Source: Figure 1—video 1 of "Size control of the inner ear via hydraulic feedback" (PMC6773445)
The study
The authors combine live confocal imaging, image analysis, physical modelling and physiological measurements in zebrafish embryos to study how the developing inner ear reaches its size.

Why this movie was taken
It is part of the basic description of normal, unperturbed ear development. It is a 2D confocal time-lapse of the otic region, which lies between the hindbrain and the ectoderm; the frames do not label which side is which. The embryo carries transgenes for membrane-citrine (cell outlines) and H2B-tdTomato (nuclei). The movie is a single greyscale panel in which cell outlines are bright; this is probably the membrane-citrine channel alone, as the methods list only that label for this movie. Stated sampling is 0.2 µm per pixel and 2 min between frames; the file contains many repeated frames. The printed clock, read as hours:minutes post-fertilization, runs from 12:00 to 31:57. Scale bar 20 µm.

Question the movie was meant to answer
How do the cells and the overall tissue of the developing ear, and the tissues next to it, change in shape, size and arrangement over this period?

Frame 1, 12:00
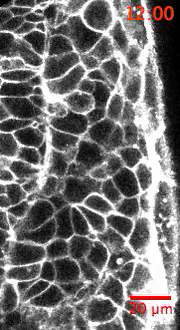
The zebrafish inner ear begins as the otic placode, a patch of ectoderm-derived cells beside the hindbrain. In zebrafish, other work shows that these cells polarise into an epithelium and hollow out a lumen within the cell mass, instead of folding inward as a cup as in chick or mouse. Ion transport then draws in water, and the fluid-filled vesicle grows. Its final size therefore depends on cell number and shape, fluid entry, and resistance from the wall and neighbouring tissues. This unperturbed embryo lets the authors follow all of these together.

At 12:00 the ear has no recognisable form. The thin, flattened cells bordering the empty exterior are surely the surface ectoderm, which makes the opposite tissue the probable hindbrain. There, many cells lie elongated across the tissue and end at a bright, fairly straight boundary along part of its length, as expected of an organising neuroepithelium. Between the two, polygonal cells of mixed size pack several deep, with no shared axis, closed ring or lumen, so the otic precursors among them still look unepithelialised. Membrane outlines alone cannot show which cells will become ear. A few large, smoothly rounded cells are probably in mitosis, suggesting that the population is still proliferating.

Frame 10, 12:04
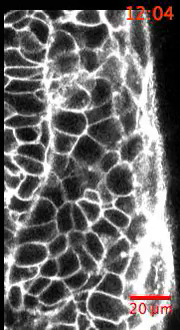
Cells between the hindbrain and the surface ectoderm are dividing, which supports the earlier guess that the large round cells were in mitosis. The round cell at the end of the field nearest the hindbrain's straight boundary is replaced by two smaller round cells at 12:02. They lie side by side along the hindbrain-to-ectoderm axis, and by 12:04 look less round, as expected of daughters regaining contact with neighbours after cytokinesis.

Other cells appear to be at earlier stages. Near the ectoderm, about midway along the field, a polygonal cell has become rounder, probably through the cortical tension and pressure of mitotic entry. At the opposite end, a round cell has elongated toward the ectoderm, perhaps in anaphase, though no cleavage furrow is clear. A slight focal shift could also change these profiles.

Most neighbours keep their arrangement, and no lumen or ordered epithelium appears. Membrane outlines cannot show whether the dividing cells are otic.

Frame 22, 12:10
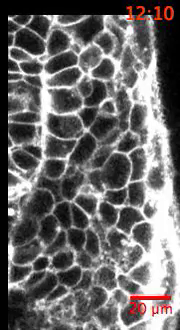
The two divisions left open in the last note have both moved on, so the tissue beside the surface ectoderm is still adding cells. At the end of the field away from the hindbrain's straight boundary, the elongated cell had become two rounded cells by 12:06. They lie side by side along the hindbrain-to-ectoderm axis and persist at 12:08, which supports the anaphase guess and suggests cytokinesis took only minutes.

The round cell near the ectoderm, midway along the field, stays round through 12:08, then becomes oval at 12:10, with its long axis roughly parallel to the surface. This is probably spindle elongation in anaphase, but no furrow confirms it.

Between 12:08 and 12:10 cell profiles change across all the tissues at once, probably because the focal plane shifted, so the newly clear row of blocky cells against the hindbrain cannot yet be read as epithelialisation. There is still no lumen.

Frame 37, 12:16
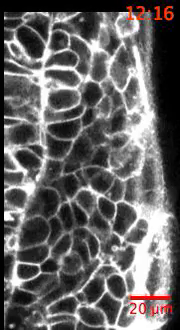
The oval cell near the surface ectoderm has probably finished dividing, supporting the earlier anaphase reading. At 12:12 two rounded, touching cells occupy roughly its place, and both are still round at 12:14. They lie obliquely, one nearer the ectoderm, so the pair may have tilted as cytokinesis ended and neighbours pushed back.

Another cell seems to be entering mitosis deeper in the tissue, toward the end away from the hindbrain's straight boundary. It rounds from 12:10 and is nearly circular by 12:14, as expected when cortical tension and internal pressure rise. Its smaller, dimmer profile at 12:16 does not show division: profiles change throughout the field, so the plane has probably moved again. The same shift may explain the large, grainy profile near the ectoderm, perhaps a grazed cell surface rather than growth.

Blocky cells remain lined up against the hindbrain as the plane varies, so that row is probably real, though its identity is unknown. No lumen is visible.

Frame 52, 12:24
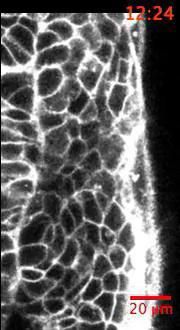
The tissue between hindbrain and surface ectoderm keeps its overall layout, and much of the change in cell shape probably reflects new depths being cut. The clearest candidate for a real event lies in the row against the hindbrain: one blocky cell turns grainy at 12:18, and by 12:22 two rounded profiles lie in its place along the hindbrain-to-ectoderm axis. A division could produce this, but the cell was not seen to round up first, and a neighbour entering the plane would look similar.

The deeper cell thought to be entering mitosis is round at 12:18 and oval at 12:20, which fits anaphase, but no clear daughter pair follows.

The row itself holds through 12:22, then looks less regular at 12:24 as profiles change everywhere, so its tidiness depends on depth. Toward the end away from the hindbrain's straight boundary, narrow cells beneath a curved border may be starting to align, though their otic identity is a guess. No lumen is visible.

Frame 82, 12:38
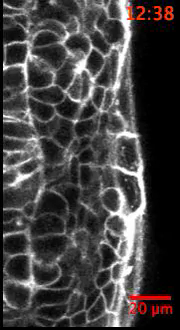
The tissue shows no sign of becoming ear epithelium: cells remain packed several deep, without a shared axis or lumen. The section continues to shift in depth, so most reshaping cannot be read as cell movement. The narrow cells suspected of aligning at 12:24 give way to large, blocky profiles, which weakens that guess. A straight boundary with the probable hindbrain can now be followed along more of its length.

Proliferation continues under the surface ectoderm. One cell becomes conspicuously round by 12:32 to 12:34, stretches along the surface with a slight waist at 12:36, and is replaced by two round profiles, one on each side of its former centre, at 12:38. Rounding, elongation and separation in this order make a division the best reading, completed within about four minutes.

The surface layer's bright smear resolves between 12:28 and 12:34 into two large, bulging cells sharing a wall. They may be periderm, the embryo's outer covering. Their sudden clarity more likely reflects a cleaner cross-section than swelling or division.

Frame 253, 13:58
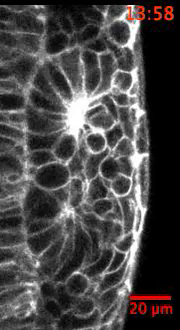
The otic cells are turning into epithelium, gathering into two rosettes toward opposite ends of the tissue, about 45–50 µm apart. The end away from the hindbrain's straight boundary leads: its hindbrain-side cells lengthen from about 13:06 and by 13:12 point toward one spot. At the other end, cells converge on a bright focus by 13:18 to 13:22. By 13:30 wedge-shaped cells radiate from a focus at each end, and the later one grows the brighter, intensely so from about 13:42. The foci are probably shared apical surfaces, where polarity proteins and junctions collect and actomyosin narrows the cell tips. Crowded apical membranes would concentrate membrane-citrine. Persistence over more than half an hour argues against a passing focal shift, though depth still varies.

The row whose identity was uncertain is therefore probably otic, its basal side against the hindbrain. The ectoderm-facing side remains less ordered, so epithelialisation looks uneven. Round cells near and between the foci suggest that division continues during polarisation.

Each focus may mark a future lumen site. Tiny dark gaps appear within the brighter one at 13:44, but no definite lumen is open, and saturation could hide a slit.

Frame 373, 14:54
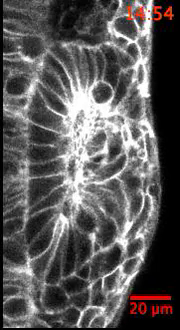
The otic epithelium is linking its two rosettes along a shared apical midline. At 13:58 large, rounded cells separated the foci. From about 14:04 taller cells beside the hindbrain line up there, and by 14:54 they form an almost continuous columnar row ending on a bright, patchy seam. The foci stay about 45–50 µm apart, so apical surface has probably been built or aligned between them, with little convergence of the rosettes.

The ectoderm-facing side lags. Curved cells fan out from the dimmer focus by 14:44, but the middle remains disordered.

Tiny dark profiles spread through the brighter focus from 14:16 and later along the seam. They could be constricted cell tips cut crosswise or small fluid pockets. A larger smooth-edged profile, about 5 by 9 µm, sits on the seam beside the dimmer focus from 14:12 and shrinks away between 14:34 and 14:38. It may be a short-lived fluid pocket or a cell bulging at the midline; it is no darker than some cell interiors, so no lasting lumen can be claimed.

By 14:50 a round cell sits against the brighter focus. It is probably in mitosis at the apical surface, as in other pseudostratified epithelia, although no division is seen.

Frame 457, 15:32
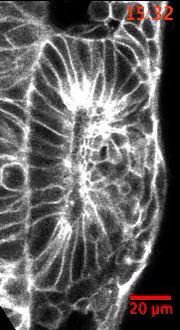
The otic epithelium is opening its lumen as apical faces separate along the shared midline. By 15:08 to 15:10 a slit lies beside the brighter focus, sharply edged by the hindbrain-side columnar cells. It persists, reaching roughly 25 µm long and 5–6 µm wide at 15:32. A smaller gap near the dimmer focus is visible by 15:10 and lengthens along the seam, still poorly resolved from the first. Separate openings near the rosettes support the idea that each focus marks a lumen site. Ion-driven water entry is probably parting the membranes, though a depth shift between 15:04 and 15:10 obscures when the slits began.

The tiny dark profiles now look more like constricted cell tips than fluid pockets, because a similar polygonal mesh remains on the slit's ectoderm-facing side. Cells there radiate more clearly around the brighter focus, but the middle is still disordered.

Near the dimmer focus, a teardrop-shaped cell at 15:00 trails a thin process away from the focus, probably rounding for mitosis while keeping basal contact.

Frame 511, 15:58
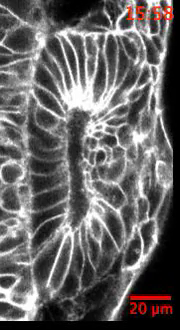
The two lumen openings have joined into one continuous cavity, and the otic placode is becoming a vesicle. The dark slit runs without a break between the rosettes by about 15:44. By 15:58 it is nearly 60 µm long but only about 7 µm wide. The ear's outer length barely changes, so the early space seems to come mainly from parting apical faces, with fluid probably entering, although depth shifts affect its apparent width.

Otic cells also divide against the new lumen, which strengthens the idea of apical mitosis. Beside the brighter focus, a round cell at 15:36 is followed by two touching profiles at 15:38. On the ectoderm-facing side near the dimmer focus, an oval cell at 15:40 is followed by two round profiles at 15:44. On the hindbrain side, a large rounded cell touching the lumen at 15:50 to 15:52 gives way at 15:54 to two profiles, which lie side by side across a shared membrane until 15:58. All three fit cytokinesis, the last most firmly because the pair persists.

The ectoderm-facing wall still lags. Cells fan out at both ends, but the middle keeps its mesh of apparent cell tips, suggesting that this wall is cut obliquely.

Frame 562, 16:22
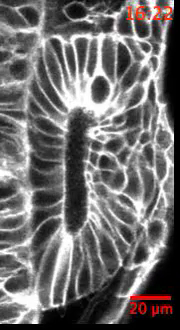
The otic epithelium is adding cells while keeping its wall intact: cells round up against the lumen, divide, and lengthen again. On the ectoderm-facing side near the dimmer focus, a swollen oval cell touches the lumen at 16:02, and two rounded profiles lie in its place along the lumen axis at 16:06. By 16:12 they are tapering, and slender columnar cells fill the spot by 16:22. Such a division plane probably lets both daughters keep apical contact, though their unequal profiles suggest an oblique cut.

Beside the brighter focus, an elongated cell body appears to move apically between 16:12 and 16:22, trailing a thin stalk to the basal edge. This strengthens the idea of mitotic rounding with basal attachment retained. A neighbour that is round against the focus at 16:14 to 16:18 is slender by 16:20, with no pair seen.

The ectoderm-facing wall is catching up, with radial cells spreading from the dimmer focus toward the still-meshed middle. The lumen widens from about 7 to 10 µm while its length stays near 60 µm. Its interior also darkens, as expected if the cavity is deepening above and below the plane, and its sides become straighter, perhaps as apical junctions align.

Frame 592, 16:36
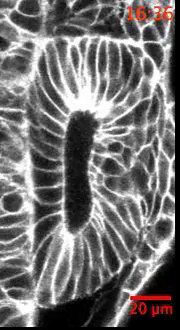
The otic epithelium completes the apical mitosis anticipated beside the brighter focus, and its daughters rejoin the wall within minutes. The oval cell of 16:22 is replaced at 16:24 by two touching profiles lying side by side along the lumen surface, and a membrane separates them clearly by 16:26. A thin line still runs from the larger one toward the basal edge, so a basal process may survive division. By 16:28 both profiles are narrowing, and by 16:32 to 16:36 slender columnar cells fill the site. Cytokinesis was thus fast and re-elongation slower, probably as mitotic cortical tension relaxed and neighbours squeezed the daughters. Their unequal size may reflect an oblique cut.

The lumen widens further, from about 10 to 12 µm, mostly toward the ectoderm, while its length holds near 60 µm. Fluid entry may contribute, but surrounding tissues change at the same time, so a depth shift could account for part of it. The ectoderm-facing middle remains a mesh.

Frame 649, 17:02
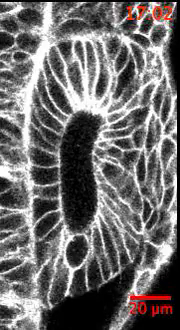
The ear's cavity is inflating across its short axis while the wall around it becomes a more complete epithelium. The lumen widens gradually from about 13 to 16–17 µm, its length staying near 60 µm, and its hindbrain-facing side bows slightly outward. Widening over successive frames, despite depth shifts, strengthens the case for fluid entry, which probably pushes the side walls apart more easily than the crowded ends.

The ectoderm-facing middle is losing its mesh. By 16:58 to 17:02 long, tapering cells span most of this wall, with small polygonal profiles left mainly toward the brighter focus. These cells are probably elongating and aligning, although a better-oriented cut would contribute.

At the dimmer focus, a wedge-shaped cell at 16:58 gives way at 17:02 to a large oval one touching the lumen, with a thin basal stalk, probably entering mitosis. Round profiles near the brighter focus at 16:44 to 16:50 vanish without clear daughters, so division there is unproven.

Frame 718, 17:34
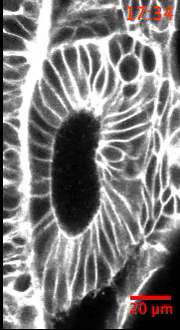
The ear is enlarging its cavity by fluid accumulation while the hindbrain-facing wall thins. The lumen widens steadily from about 17 to 23–24 µm, with its length still just over 60 µm, as the wall's cells shorten from roughly 14–15 to 10–11 µm. The straight hindbrain boundary barely moves, so luminal pressure probably flattens cells against resistant tissue, although active shortening or a depth shift could contribute.

At the brighter focus, division is now unmistakable. A heart-shaped cell at 17:14 shows its cleavage furrow cutting from the basal side toward the lumen. Two daughters stand side by side by 17:18 and are slender by 17:28. In other epithelia, basal-to-apical furrowing helps preserve apical junctions, which here would keep the fluid sealed in.

The oval cell at the dimmer focus disappears by 17:08 without clear daughters, leaving its division unproven. On the ectoderm-facing side, another oval cell reaches the lumen at 17:28–17:34, perhaps entering mitosis.

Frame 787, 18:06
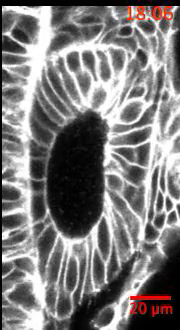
The otic vesicle is gaining lumen largely at the expense of wall thickness. The lumen widens from about 24 to 28 µm, while its length stays near 63 µm and the ear's outer width barely changes. Hindbrain-facing cells flatten further, from roughly 11 to 8 µm. The thicker ectoderm-facing wall now also appears to thin, from about 26 to 21 µm, although its cut varies more. Fluid pressure probably stretches cells sideways against confining tissues, but active shortening or a depth shift could contribute.

The crowded ends stay tall. Beside the brighter focus, loosely packed round profiles give way to columnar cells curving around the corner from 17:46, so this part is probably joining the radial epithelium, unless the section simply moved.

Several cells take turns rounding near the lumen there. One at the focus is round at 17:44 to 17:50 and slender by 17:52. A second, among the columns of the tall end, is round at 17:54 to 17:56. A third, on the ectoderm-facing side, swells from spindle-shaped at 17:56 to broadly oval at 18:06. None shows a furrow or clear daughters. The ectoderm-side oval cell of 17:34 is lost by 17:40, so its division remains unproven.

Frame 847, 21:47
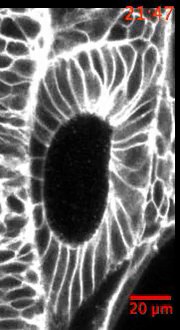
The otic vesicle is settling into a closed epithelium of unequal thickness. Until 18:32 the lumen keeps widening, from about 28 to 30 µm. By 21:47 it is about 32–33 µm wide and 65 µm long. The clock skips more than three hours between these frames, and both views look alike. Widening at the pace before the gap, near 6 µm an hour, would have added far more, so either inflation slowed or the recording resumed at another depth or in another embryo.

Hindbrain-facing cells thin further, to about 6 µm, and the hindbrain boundary starts to bow around the ear. The ectoderm-facing wall stays near 20 µm and the ends near 30 µm, probably because crowded columnar cells resist stretching. In zebrafish the first tether hair cells and presumptive sensory epithelia lie at the two poles (PMC4360185), but these outlines cannot identify them. The corner beside the brighter focus is now a fan of long cells, supporting its entry into the epithelium.

Cells still round up against the lumen. Two on the ectoderm-facing side are swollen together at 18:12 to 18:14; one collapses by 18:18, the other narrows by 18:24. At 18:16 to 18:20 a rounded cell bulges from the thin wall. None yields clear daughters. The oval cell of 18:06 also narrows without dividing visibly, leaving its mitosis unproven.

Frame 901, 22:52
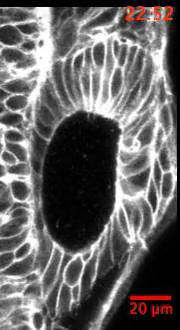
The otic vesicle is still inflating, now along both axes. The lumen grows from about 33 to 37–38 µm wide and from 65 to 70 µm long. Gaining this much in an hour makes the slowing suggested at 21:47 doubtful; a different section depth may explain that small gain.

The ear's outer width barely changes, so the side walls give up the space. The ectoderm-facing wall thins from about 20 to 16 µm, and hindbrain-facing cells flatten into a layer about 4–5 µm thick. The end at the brighter focus stays tall, at over 30 µm. Fluid pressure probably stretches the side walls, while crowded columnar cells may resist it.

Mitotic rounding probably continues at both ends. At the dimmer focus, a cell beside the lumen is circular at 22:42 and oval at 22:52, with no furrow. Near the brighter focus, two plump cells touch at 22:32, one round profile remains at 22:42, and slender cells fill the site by 22:52. A division is possible, but the sampling is too sparse to prove it.

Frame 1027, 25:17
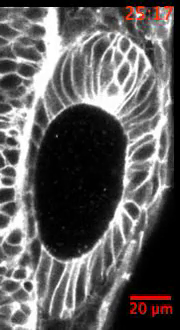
The otic vesicle is now growing outward, no longer gaining lumen only at the expense of its wall. The lumen widens from about 38 to 45 µm and lengthens from 70 to 77 µm, while the ear's outer width rises from roughly 58 to 63 µm. The hindbrain-facing wall, already about 4 µm thick, has little left to give. Instead, the hindbrain boundary, already bowed by 5–6 µm along the ear at 22:52, bows to about 7–8 µm, as if it were yielding to pressure, though section depth may contribute. The sharp lumen corner near the brighter focus rounds out and the straight ectoderm-facing side bows outward, as expected of an inflating cavity.

The stretched hindbrain-facing wall still adds cells. One swells into the lumen from 24:42 to 24:52, and at 24:57 a new cross-wall splits its place into two flat cells lying end to end along the wall. Dividing in the plane of the sheet keeps the layer one cell thick while widening it.

On the ectoderm-facing side, a cell is circular at 23:27 to 23:42 without daughters, and the oval cell at the dimmer focus slims without visible division.

At the brighter focus, polygonal profiles spread among the columns from 24:02, probably staggered pseudostratified cell bodies or an oblique cut.

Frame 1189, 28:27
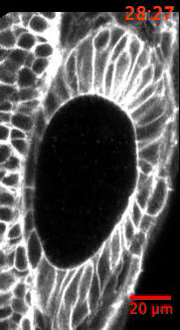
The otic vesicle keeps inflating, with its lumen growing steadily from about 45 to 50 µm wide and 77 to 85 µm long. The extra width again comes mostly from the ectoderm-facing wall, which thins from about 15 to 10–12 µm, perhaps because the ear's outer side widens little. The end beside the brighter focus remains over 30 µm tall, but its thick bright apical cap becomes a thinner edge by 28:27. Crowded cell tips are probably spreading as the luminal surface expands, though section depth may contribute. The polygonal profiles there give way to long columns by 26:22, consistent with an oblique cut or staggered cell bodies.

Proliferation continues at both ends. On the ectoderm-facing side near the brighter focus, an oval cell at 25:22 is followed by two round profiles at 25:27. At the dimmer focus, a swollen cell touching the lumen at 27:47 becomes two round profiles side by side at 27:57, tapering by 28:07: a probable division that leaves both daughters at the lumen. Round cells at the dimmer focus at 25:47 and beside the brighter focus at 27:22 keep basal stalks but show no pair. A swollen cell near the brighter focus has a nested outline at 27:57 and gives way to two profiles at 28:02 to 28:07, which favours mitosis over death.

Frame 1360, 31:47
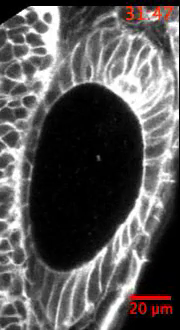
The otic vesicle keeps inflating, but unevenly. The lumen first lengthens, from about 85 to nearly 90 µm by 29:30, at a width near 50 µm. Its section then hardly grows until about 30:07 and takes an angular outline, with a flattened side between two corners where swollen cells meet the lumen. Afterwards it rounds up again and widens to about 54–56 µm, reaching about 92 µm long. Rounding cells may locally distort the wall, or the plane may have shifted.

The tall end beside the brighter focus, which had kept its height, now also gives way, shortening from over 30 to about 27 µm as its lumen side moves outward. Its columnar cells probably spread as the cavity stretches, though a different section depth could shorten them too. The ectoderm-facing wall thins slightly, to about 8–10 µm, and the hindbrain-facing layer stays only 3–5 µm thick.

Cells divide against the lumen at this end. The swollen cell at its hindbrain-side corner, seen at 29:37 to 29:42, becomes two touching lobes at 29:47 and narrower profiles by 29:52. At 30:37 a heart-shaped cell shows a cleft on its basal side, like the earlier furrow, and slender cells fill the site by 31:12. At 31:42 another oval cell lies there, replaced at 31:47 by an intensely bright cluster with two or three dark pockets, perhaps a cleaving cell cut obliquely.

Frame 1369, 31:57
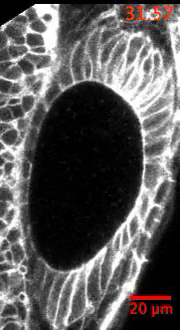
The otic vesicle holds its size and layout over these last ten minutes, with the lumen still about 56 by 92–94 µm. Growth at the recent pace of roughly 2 µm an hour would be too small to measure here, so this does not mean inflation has stopped.

The one notable change is in the tall end beside the brighter focus. The bright, pocketed cluster against the lumen gives way at 31:52 to small, bright-edged profiles side by side, tapering basally, and by 31:57 only slender columnar profiles occupy the site. An oval cell at 31:42, the lobed cluster at 31:47 and narrow profiles minutes later fit an apical division with re-elongating daughters, at the pace of earlier ones. Such rapid loss weakens the ideas of a differentiating sensory cell or a dying one, which should usually persist longer. The pair is small and blurred, and neighbouring profiles change simultaneously, so a shift in depth through crowded cell tips remains possible. The thin hindbrain-facing wall stays continuous, as a fluid-retaining epithelium requires.

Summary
The zebrafish ear becomes a fluid-filled vesicle by polarising a solid cell mass, opening it internally and inflating it. From 12:00 to 12:38 its cells are unordered and some divide. Between 13:12 and 13:30 two rosettes form, one end leading the other; their foci are probably shared apical surfaces, and by 14:54 a seam links them. Slits are open by 15:08–15:10, their start hidden by a depth shift, and join by 15:44.

The lumen then grows from about 60 by 7 µm (15:58) to 60 by 10 µm (16:22), 65 by 33 µm (21:47) and 93 by 56 µm (31:57). It first widens at nearly constant length while the side walls thin; after about 21:47 it also lengthens, and from about 22:52 the whole ear grows outward. Fluid pressure, probably driven by ion transport, would explain this rounding and thinning, but the movie measures neither. In the same study's ouabain movie, with salt transport blocked, the lumen section shows no clear net growth between about 30:45 and 33:40.

Otic cells round up and divide against the lumen, for example at 15:52–15:58, 16:22–16:26, 17:14–17:18, 24:52–24:57 and 29:42–29:52. Daughters at the tall ends become slender within about ten minutes, so the wall adds cells while staying continuous.

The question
The movie answers this partly. Polygonal cells (12:00) become radial columns (13:12–16:22). The hindbrain-facing wall then thins from about 15 to 3–5 µm and the ectoderm-facing wall from about 26 to 8–10 µm, while the ends stay tall (17:02–31:57). Lumen area in section rises roughly tenfold between 16:22 and 31:57, far more than the ear's outer width. The hindbrain boundary bows gradually around the ear, by about 2–3 µm at 17:00, 5–6 µm at 22:00 and 8–10 µm at 28:00, suggesting that the neighbour yields.

One optical plane cannot give volumes or total cell number. Depth shifts limit tracking, above all from 12:00 to 12:38. The clock jumps from 18:32 to 21:47 with little change in the ear, so the two parts may differ in depth or even embryo, and growth across the gap is unknown. Changes in hindbrain and ectoderm cells remain unclear. The cause of growth is untested here.

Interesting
1. The wall thins unevenly: hindbrain-facing cells flatten while the ends stay over 25 µm tall. Regional stiffness, crowding or cell fate could set this. I am confident of the pattern in this plane, but not of its cause. 3D segmentation, laser cuts, local actomyosin inhibition and sensory-fate markers could separate these.

2. The hindbrain-facing side epithelialises first, and the lumen opens near both rosettes before joining. Hindbrain or basement-membrane cues might orient polarity. Confidence is moderate, because oblique cuts exaggerate the lag and the slits could connect out of plane. Volumetric imaging of apical and laminin markers, then local laminin disruption or hindbrain ablation, would test this.

3. Otic cells divide at the lumen, with furrows cutting from the basal side (17:14, and probably 30:37), a probable basal process surviving another division (16:26), and even a cell of the thin wall splitting end to end within the sheet (24:57). This could keep the wall sealed under pressure. The divisions are clear, but the sealing role is a guess. Junction and myosin reporters, with luminal dye during misoriented divisions, could test for leaks.

